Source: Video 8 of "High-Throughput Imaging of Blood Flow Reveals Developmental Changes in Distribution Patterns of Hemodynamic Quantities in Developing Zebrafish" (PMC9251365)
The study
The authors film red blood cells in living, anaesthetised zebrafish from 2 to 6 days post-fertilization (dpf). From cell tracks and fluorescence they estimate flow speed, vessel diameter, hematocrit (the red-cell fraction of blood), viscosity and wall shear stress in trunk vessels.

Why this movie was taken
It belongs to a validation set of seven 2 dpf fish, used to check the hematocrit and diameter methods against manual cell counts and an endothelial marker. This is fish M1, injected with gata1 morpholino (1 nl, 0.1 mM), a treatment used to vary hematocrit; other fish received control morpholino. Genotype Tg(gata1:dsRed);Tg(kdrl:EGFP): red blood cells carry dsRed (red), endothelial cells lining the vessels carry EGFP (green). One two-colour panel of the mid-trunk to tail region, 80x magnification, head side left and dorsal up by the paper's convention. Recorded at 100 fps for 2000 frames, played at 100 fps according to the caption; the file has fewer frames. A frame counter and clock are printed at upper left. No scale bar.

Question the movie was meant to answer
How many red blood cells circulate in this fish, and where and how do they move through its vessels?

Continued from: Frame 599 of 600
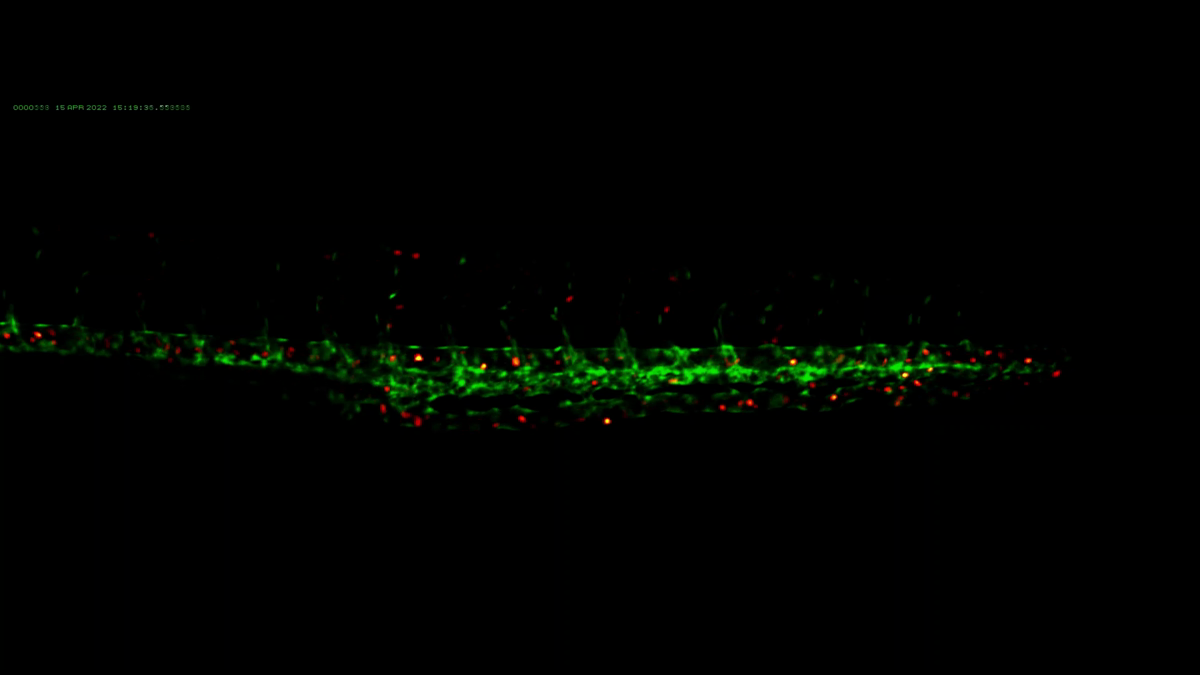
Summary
The heart, beating at about 2.9 Hz, drives sparse dsRed red cells tailward through the aorta. They turn at the tail tip and return headward through the caudal venous plexus, while a minority detours through intersegmental and dorsal vessels. Over about 20 s, the kdrl-labelled walls showed no visible remodelling.

From the first seconds, red cells climbed some intersegmental vessels, crossed dorsally and ran down others to the aortic level, although overlap hid any junction with the vein. Around 14 s, bright cells made the artery-to-vein turn and a batch of cells spread into the ventral plexus. Each beat had the same form: aortic cells surged, slowed and paused for about 0.1 s, and in the trunk they slipped slightly headward in nearly every beat, while the distal aorta kept creeping tailward. Ventral plexus cells slowed to about a third of peak speed but kept running, probably because compliant, wide veins damp the pulse. Cells in narrow channels beneath the distal aorta stopped with the aorta, so venous damping is local. A few cells were held in place, one for the first 6 s and another from about 11 to 20 s, before leaving.

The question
The movie answers this partly. A typical frame shows about 70 to 100 separable red cells, depending on the brightness cut-off. This is a field count, not a total: cells overlap, dim cells may be missed, and the head and heart are out of view. By the same count, control fish C1 (Video 6) shows about 200 to 230, so M1 has roughly a third to under half as many; overlap makes this an underestimate of the gap, and one control does not size the morpholino effect. C1 beats at the same rate, 2.9 Hz. In a related study, gata1 knockdown lowered hematocrit without a significant change in heart rate (PMC10721208).

Routes and directions are clear: aorta tailward, ventral return headward, about a dozen intersegmental limbs carrying cells up and about as many carrying them down. Each limb that could be followed kept one direction throughout. That near-even split matches the arterial and venous balance known from other work (PMC6737902). Speeds can only be compared in cell widths, because there is no scale bar.

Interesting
One compact bright cell crept headward throughout, averaging about 1.7 of its own widths per second, and only about 0.5 between 6 and 9 s, while neighbours passed it. It advanced several times faster just after each surge than in the rest of the beat, so flow probably drags it along the wall or through a side channel rather than it crawling. I am confident of the slowness and the pulsed advance, less of the cause of the drag; it could also be a small clump. High-magnification imaging with a macrophage marker and adhesion blockade would test this.

Dorsal cells converged from both sides above draining segments (frames 507, 545). Near the tail, one limb drained cells arriving from both neighbours; mid-to-posterior, two adjacent limbs, probably a left and right pair, each took one stream. This could mark stable pressure minima above venous intersegmental vessels. My confidence is good for the directions, moderate for the pressures. A venous flt4 reporter, or ablating one drain, would test it.

Channels beneath the distal aorta stopped in diastole while the ventral return ran on (frames 557, 587). Endothelial and blood stem cells there may experience different shear rhythms. I am moderately sure; light-sheet imaging would separate them from the overlapping aorta, and slowing the heart should lengthen their stops.

